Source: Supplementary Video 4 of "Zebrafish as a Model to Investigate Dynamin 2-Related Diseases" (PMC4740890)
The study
The authors use zebrafish to study dynamin-2 (DNM2), a GTPase involved in membrane fission whose mutations in people cause centronuclear myopathy (CNM) or a form of Charcot-Marie-Tooth neuropathy (CMT). They knock down the fish gene dnm2a with morpholinos and, separately, inject embryos with human DNM2 mRNA, either wild-type or carrying a CNM or a CMT mutation, then examine movement, muscle and motor neurons.

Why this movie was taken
It belongs to a set of three touch evoked response tests at 48 hours post fertilization, one for each human mRNA. This one is the wild-type DNM2 mRNA injection, the comparison for the two mutants. mRNA was injected at the one- to two-cell stage; 200 pg per embryo was the dose chosen for analysis. In the test a needle gently touches the tail and the reaction is watched. Single panel, plain transmitted-light view, no fluorescent marker. Frame interval and scale are not stated; some of the 82 frames are repeats.

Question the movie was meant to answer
How does an embryo given wild-type human DNM2 mRNA react to touch?

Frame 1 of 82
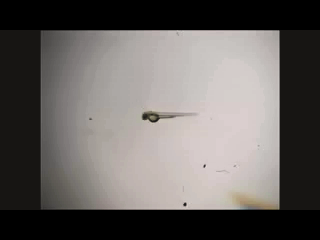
This is a two-day-old zebrafish embryo, whose escape reflex tests the whole path from skin to muscle. At this age, known circuitry runs from touch-sensitive Rohon-Beard neurons in the trunk and tail, through spinal interneurons and hindbrain neurons such as the Mauthner cells, to motor neurons. These release acetylcholine onto the myotomes, where T-tubules carry the excitation inward to trigger calcium release and contraction. A normal embryo bends sharply, then swims off with alternating left and right contractions.

Dynamin-2 pinches membrane necks during endocytosis, and work elsewhere links it to T-tubule organisation in muscle and to myelinating Schwann cells. The touch therefore asks whether extra wild-type human DNM2 leaves this path working. A weak response could come from sensory, neural, synaptic or muscle failure, which behaviour alone cannot separate.

For now the embryo is at rest and untouched: the needle is only a blurred shape far from the tail. It lies on its side, free of its chorion, with a dark eye, a round yolk with its extension, and a straight, slender trunk and tail. The mRNA has therefore not grossly disrupted axis formation, but a still body cannot show whether the reflex works.

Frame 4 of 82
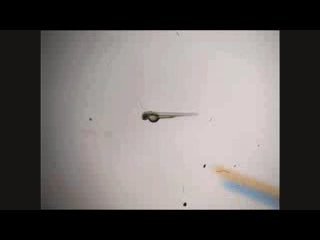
The embryo stays at rest while the needle advances toward its tail without reaching it, so the touch circuit has probably not yet been driven. Head, yolk and the straight tail keep the same position and outline throughout, with no bend that would show myotomes contracting on one side.

This stillness is expected rather than a sign of weakness. In other zebrafish work, the early spontaneous coiling has faded by two days and embryos mostly lie quiet between stimuli. Vision does not yet reliably drive escape at this age, and the lateral line, which senses water movement, is still maturing, so an approaching object would probably do little until it deforms the skin and excites the Rohon-Beard endings. The quiet baseline is useful: a movement that begins at contact could be attributed to the touch. It does not yet tell us whether the extra wild-type DNM2 affects nerve or muscle.

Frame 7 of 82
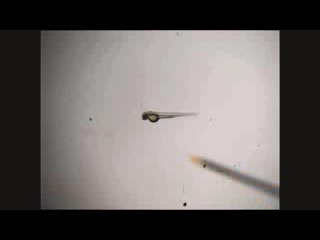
The embryo is still at rest and its escape circuit has not visibly fired, even though the needle has now swung much closer to the tail, stopping short of the skin. Most of that approach comes in the last step; the frames before it are nearly identical and may be repeats, so they add little evidence of quiet.

The stillness after the approach says more. An escape at this age would normally bend the trunk within tens of milliseconds and then shift the body, yet head, yolk and tail tip have not moved. A completed escape between frames is therefore unlikely. The needle is strongly blurred and shows no kink where a shaft would enter water, so it is probably still in the air above the dish. It would then push no water against the skin, and this approach tests neither the Rohon-Beard endings, which need the skin to be deformed, nor the lateral line. Motor neurons and myotomes also remain untested, so nothing yet bears on the effect of extra wild-type DNM2.

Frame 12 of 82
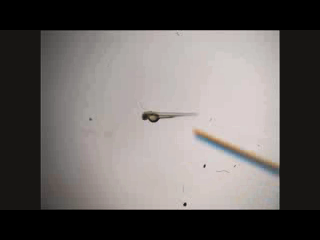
The embryo still holds its resting posture, and its escape circuit shows no output. The needle has come to within about a third of a body length of the tail tip, yet the tail stays straight and the head and yolk have not moved. Several neighbouring frames look like repeats, so this is only a few independent moments of quiet.

The shaft is still blurred and unbroken along its whole length, with no sign of a water surface crossing it, so it is probably still above the water. The quiet therefore says little about sensitivity to water movement. The Rohon-Beard endings, which branch through the tail epidermis, have probably not been deformed at all, although sub-threshold activity would be invisible here. Without contact, this quiet cannot be read as weakness from the extra wild-type DNM2, nor does it show that nerve and muscle are sound.

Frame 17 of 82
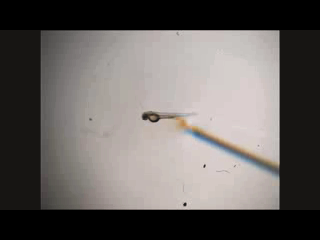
The embryo stays at rest while the needle tip arrives over its ventral side, where the yolk extension ends and the tail begins, so the Rohon-Beard endings may soon receive their first direct stimulus. The tip crosses the remaining gap in one step at frame 16, and frame 17 is nearly identical, probably a repeat. The end of the needle is smeared and broken off from the blurred shaft, as if it were moving fast or just meeting the water surface. It is thus more likely to be above the embryo than pressing on it.

The myotomes show no response: head, yolk and tail tip hold their places and the trunk stays straight. If contact had occurred, deformed skin would open mechanically sensitive channels and trigger sensory spikes, and in zebrafish larvae the fast escape then begins within about 10 to 20 milliseconds [PMC8503961]. A single new view of unknown duration could fall inside that delay. Stillness here cannot be called a failed or slowed reflex, and the effect of extra wild-type DNM2 remains open.

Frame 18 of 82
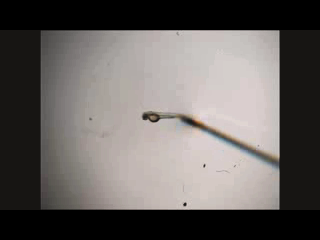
The embryo is probably still untouched, because the needle tip appears only now to be breaking the water surface above its tail. Just the last short stretch of the needle is dark and thick, while the shaft beyond stays pale and blurred, and a bright curved streak lies beside the tail where a raised or dimpled water surface would bend the light.

That curved surface and the needle itself probably explain why the end of the tail no longer shows. In the companion recordings the needle's entry likewise blots out part of the trunk or tail while the rest of the embryo stays still. A push by the needle, or a left-right bend that shortens the outline of this side-lying embryo, cannot be fully excluded. However, the head and yolk have not moved, and an escape bend would normally turn the head. The Rohon-Beard endings have therefore not yet received a convincing stimulus, and the path from skin to muscle has no output to judge.

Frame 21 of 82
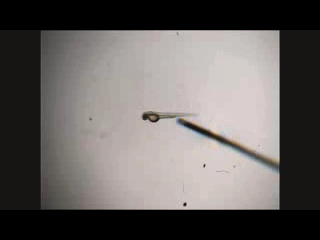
The embryo's tail shows again along its straight resting line, and its escape circuit still gives no output. The needle has shifted to the ventral side, level with the end of the yolk extension. A longer stretch of it is now dark and fairly sharp, so more of the needle is under water and it lies nearer the embryo's own plane. As the disturbed surface moves back along the shaft, the tail reappears just where it was. Its disappearance at frame 18 was therefore most simply concealment by the needle and the curved water surface, rather than myotomes contracting or the tissue being bent.

Head and yolk have not moved. Frames 18 to 20 are practically identical, so the change amounts to one step of unknown length. The Rohon-Beard endings have probably not yet been deformed, so this stillness is an untouched baseline and cannot be charged to the extra wild-type DNM2.

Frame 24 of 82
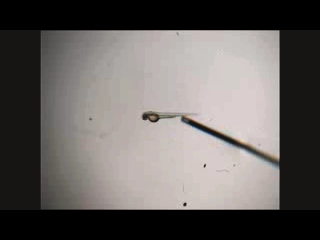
The embryo is still quiet, but the skin of its tail is now better placed to receive a real touch. The needle tip has shifted tailward and up to the ventral edge of the tail, just behind the yolk extension. It is also sharper than before, so it lies closer to the embryo's own depth and is less likely to be hovering above it. Even so, the tail edge shows no clear dent, and contact may be light or just short of the skin.

The head, yolk and tail tip hold their positions, so the myotomes have produced no visible bend. Rohon-Beard endings in the fin fold and flank skin may be starting to sense pressure, but a slow or light push could leave too few of them firing together to recruit the hindbrain escape neurons. With only one clear needle step here and an unknown interval, this stillness cannot be attributed to extra wild-type DNM2.

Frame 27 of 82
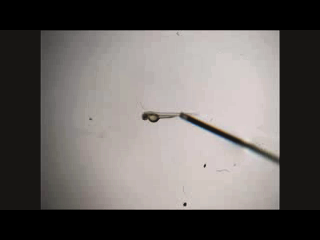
The embryo's tail is now crossed by the needle, but contact is unproven and the escape circuit gives no visible output. After almost no change through frame 26, the tip steps dorsally at frame 27, from the ventral edge of the tail to a place over the tail itself, behind the yolk extension. The tail end still emerges beyond the needle along its resting line. A tip moving dorsally at the tail's own depth would be expected to push the tail ahead of it, so this one is more likely lying just above the skin, or resting on it very lightly.

Head and yolk keep their places, so no myotome contraction is strong enough to bend the trunk. If the skin is indented, Rohon-Beard endings there could be firing already and the motor response could still be in its short delay, because this new position is seen in only one frame. That is too little to tell a missed or sub-threshold touch from a late or failed reflex, and it says nothing yet about extra wild-type DNM2.

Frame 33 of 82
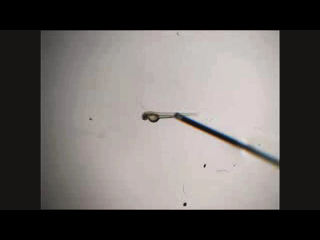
The embryo still produces no escape, although the needle tip has slid a short way headward along the tail, toward the end of the yolk extension, in two small steps, one at frame 29 and another by frame 33. The tail end keeps its resting line beyond the needle, and the head and yolk have not moved, so no myotomes have contracted strongly enough to bend the body.

A response to the frame 27 position that was merely still on its way is now unlikely. A hand-held needle probably needs longer to make these steps than the 10 to 20 milliseconds a fast escape takes to begin in larvae [PMC8503961]. More likely, the Rohon-Beard endings have not been stimulated effectively. The doubled shaft edges at frame 29 come from a quick ventral sweep, and the same length of needle stays under water throughout, so the tip was moved sideways rather than lowered. It slides across without dragging the tail, as a needle above the skin or only brushing it would. A raised sensory threshold cannot be excluded, so the effect of extra wild-type DNM2 stays open.

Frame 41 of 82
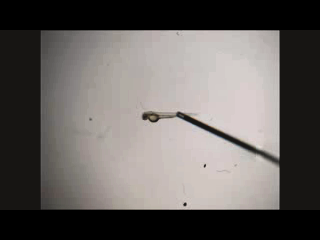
The embryo remains quiet, probably because the needle is only now coming down close to its skin. The needle sharpens from frame 36, and the bright kink where it crosses the water surface moves farther from the tip, so the submerged stretch is about a third longer by frame 41 and the tip is deeper than it was at frame 33.

The tail end keeps its straight line beyond the needle, and neither head nor yolk moves, so the tissue is not visibly pushed aside and no myotomes contract strongly enough to bend the body. The Rohon-Beard endings behind the yolk extension have probably not yet been deformed enough to drive the escape circuit. A light touch that failed to reach threshold would look the same, so the quiet so far is no sign that extra wild-type DNM2 impairs nerve or muscle.

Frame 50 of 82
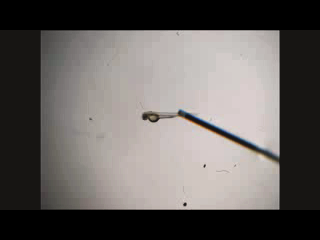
The embryo stays at rest and its escape circuit shows no output, even though the needle now makes small side-to-side movements over the tail, behind the yolk extension. The reversing fringes along the shaft probably come from this motion, and by frame 50 the tip has ended up slightly toward the dorsal side.

The tail does not follow the needle: its end keeps the same straight line, and the head and yolk hold their places. A slender tail pressed firmly would probably be dragged or dented, so contact is either absent or only a light brush. The shaft also meets the water surface at nearly the same point as at frame 41, so the descent I inferred there has not clearly continued.

Rohon-Beard endings may therefore still lack enough skin deformation to recruit the hindbrain and motor neurons. A light brush failing against a raised sensory threshold would look the same, so the effect of extra wild-type DNM2 remains untested.

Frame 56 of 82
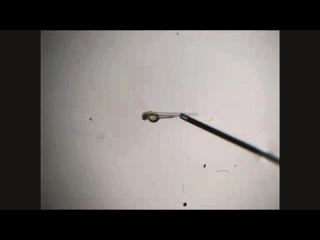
The embryo's escape circuit still shows no output, although the needle has settled onto or just over its tail, behind the yolk extension. Frames 50 to 52 are practically identical. At frame 53 the tip shifts mainly tailward, and at frame 56 it makes a larger step ventrally. The tip is now crisp, with the shaft fringes largely gone, and slightly more of the shaft is under water than at frame 50, so the needle has slowed and probably lies near the embryo's own depth.

The tail does not follow this sideways shift: its end still emerges straight beyond the needle, and head and yolk hold their places, so no myotomes have bent the body. A tip sliding over skin without dragging the tail would probably deform few Rohon-Beard endings, too few to recruit the hindbrain and motor neurons. Contact remains unproven, so neither a raised sensory threshold nor an effect of extra wild-type DNM2 can be judged.

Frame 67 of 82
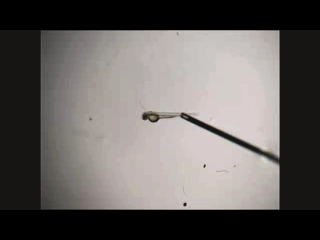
The embryo's escape circuit stays silent while the needle makes one slow stroke beside its tail. The tip has slipped ventrally by frame 62, until it lies at or just off the tail's ventral edge. It then climbs back dorsally at frames 65 and 67, to lie against or over the tail.

With the needle aside at frames 62 to 64, the tail can be followed almost unbroken to its tip: it is straight, with no visible dent or kink. Whatever contact there has been therefore left no lasting displacement, and the myotomes were not holding a hidden bend behind the shaft. Head and yolk also keep their places.

The return stroke approaches the flank from the side with the tip at its deepest so far, so it could push the fin fold and skin and recruit more Rohon-Beard endings than hovering did. The tail has not yet shifted with it, though, so the stimulus is probably still weak or absent, and the reflex under extra wild-type DNM2 remains unjudged.

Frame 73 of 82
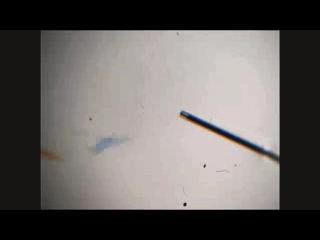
The embryo has escaped, so its path from skin to muscle works well enough to drive a fast swim. At frame 70, repeated in 71 and 72, the head and yolk extension fade from their resting line for the first time, and faint new shade appears beside the ventral yolk and the dorsal trunk. The body is still gathered near its starting place, so this is probably the first sharp bend with the head turning. In the same frame the needle sweeps a little farther dorsally across the tail, continuing its last stroke, so that sweep is the likeliest touch.

By frame 73, the next new view, the resting place is empty. Smears lie about one and two body lengths away, headward and toward the former ventral side. They are probably one embryo caught at two successive moments, the nearer first, and the farther one is cut off by the field edge. The needle shifts by only a few hundredths of a body length, so myotomes propelled the body.

Rohon-Beard input presumably recruited the escape neurons, and motor neurons then drove alternating contractions, although tail beats are not resolved. A stronger dorsal sweep at frame 47 with less of the needle under water gave no escape. The earlier quiet therefore looks more like inadequate contact than failure. Extra wild-type DNM2 has not abolished the reflex, but changes in threshold, latency or speed remain possible.

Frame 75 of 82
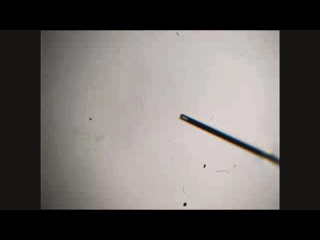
The embryo has swum right out of view, so its spinal circuit and muscle have carried the escape well beyond a single twitch. Frame 74 is nearly a repeat of frame 73. By frame 75 both smears have gone, with only a faint trace left that is probably compression residue, which supports reading them as one embryo in transit. The needle has barely shifted, so it did not chase or carry the animal.

At this body size water drag stops a glide quickly, so travelling about two body lengths probably took repeated tail beats, though none is resolved. In other zebrafish work, excitatory spinal interneurons drive each beat while glycinergic commissural cells silence the opposite side. A swim this far would need the myotomes to release and take back calcium repeatedly, which makes a severe synaptic or T-tubule defect unlikely. This fits other work, in which fish given wild-type human DNM2 RNA kept normal triads and a calcium pulse with each contraction, unlike fish given the CNM mutant S619L [PMC3882057]. Because the embryo left the field, its total distance, duration and peak speed remain unknown, and subtle weakness cannot be excluded.

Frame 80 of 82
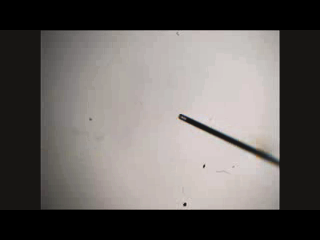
The embryo stays out of view, so its escape has not yet looped it back to where it was touched. The needle shifts only slightly, at frame 79, and the other frames are near repeats. The absence therefore rests on about two independent moments, and it cannot show how long the swim lasted or whether the embryo would have returned. In other zebrafish work, such bouts end as excitatory drive in the spinal cord wanes, but that phase lies outside the field here.

This embryo, given wild-type human DNM2 mRNA, could join sensory input, most likely the touch, to propulsive muscle contraction. The movie shows neither how much human protein was made nor how the swim compares with uninjected or mutant-injected fish, so milder effects on threshold, speed or endurance need measured groups.

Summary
In a two-day-old embryo, known escape circuitry carries touch from Rohon-Beard endings in the tail skin, through hindbrain and spinal neurons, to motor neurons and myotomes. Here the embryo rested with a straight trunk from frame 1 to frame 69. The needle arrived over the tail at frames 16 to 18 and probably broke the water surface at frame 18. The tail end was then hidden, most simply by the needle and the curved water surface, and showed again unmoved at frame 21. From frames 21 to 56 the needle went deeper and was moved sideways on or just above the tail without dragging it, and no body bend followed. It slipped ventrally at frame 62 and moved back dorsally against or over the tail at frames 65 and 67. At frame 70, during a further dorsal sweep of the needle, the head and yolk extension left their resting line, probably in the first bend. By frame 73 the embryo had left its resting place, with smears one and two body lengths away, and by frame 75 it was out of view. It had not returned by frame 80. Myotomes probably powered this with repeated tail beats, which are not resolved.

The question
The embryo given wild-type human DNM2 mRNA swam away rapidly, out of the field. Frames 70 to 75 show this, and the almost stationary needle argues against the embryo being pushed. The movie answers the question partly. It shows that one embryo could produce a vigorous, propulsive escape, so sensory, neural and muscle function were not abolished. This fits other work in which wild-type human DNM2 RNA left muscle triads and calcium release normal in zebrafish [PMC3882057]. The movie does not show the exact moment of effective contact, so touch as the trigger is likely rather than proven, and latency cannot be measured. Peak speed, total distance and bend angle are also missing. In the companion movies the single CMT-mutant embryo stopped about one body length away, within the field. The single CNM-mutant embryo swam far but curved round through the field. One embryo of each kind cannot establish a difference, which needs measured groups.

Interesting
First, the embryo stayed still during a long period with the needle close to its tail, including a marked sideways sweep at frame 47, yet escaped during a smaller sweep at frame 70 with the needle deeper in the water. This could reflect missing or weak contact, a raised sensory threshold or a gated, all-or-none circuit. I favour weak contact, with moderate confidence. Calibrated force probes or water jets, with Rohon-Beard calcium imaging in injected and uninjected siblings, would separate these.

Second, the embryo travelled headward and toward its former ventral side, covering about one body length between two moments blended in one frame. This could be the forward swim that tail touch often evokes in other zebrafish work, or a turn followed by swimming. My confidence is low, because the path is only two blended smears. High-speed video with touches at head and tail would test it.

Third, at frame 70 the head leaves its resting line while the body is still close to its starting place. This is probably a sharp, Mauthner-type first bend, which in larvae is driven by Mauthner neurons after tail stimulation [PMC8503961]. A slower spinal bend would look the same here, so my confidence is low. High-speed video, with the Mauthner cells ablated on one side, would show which it is.

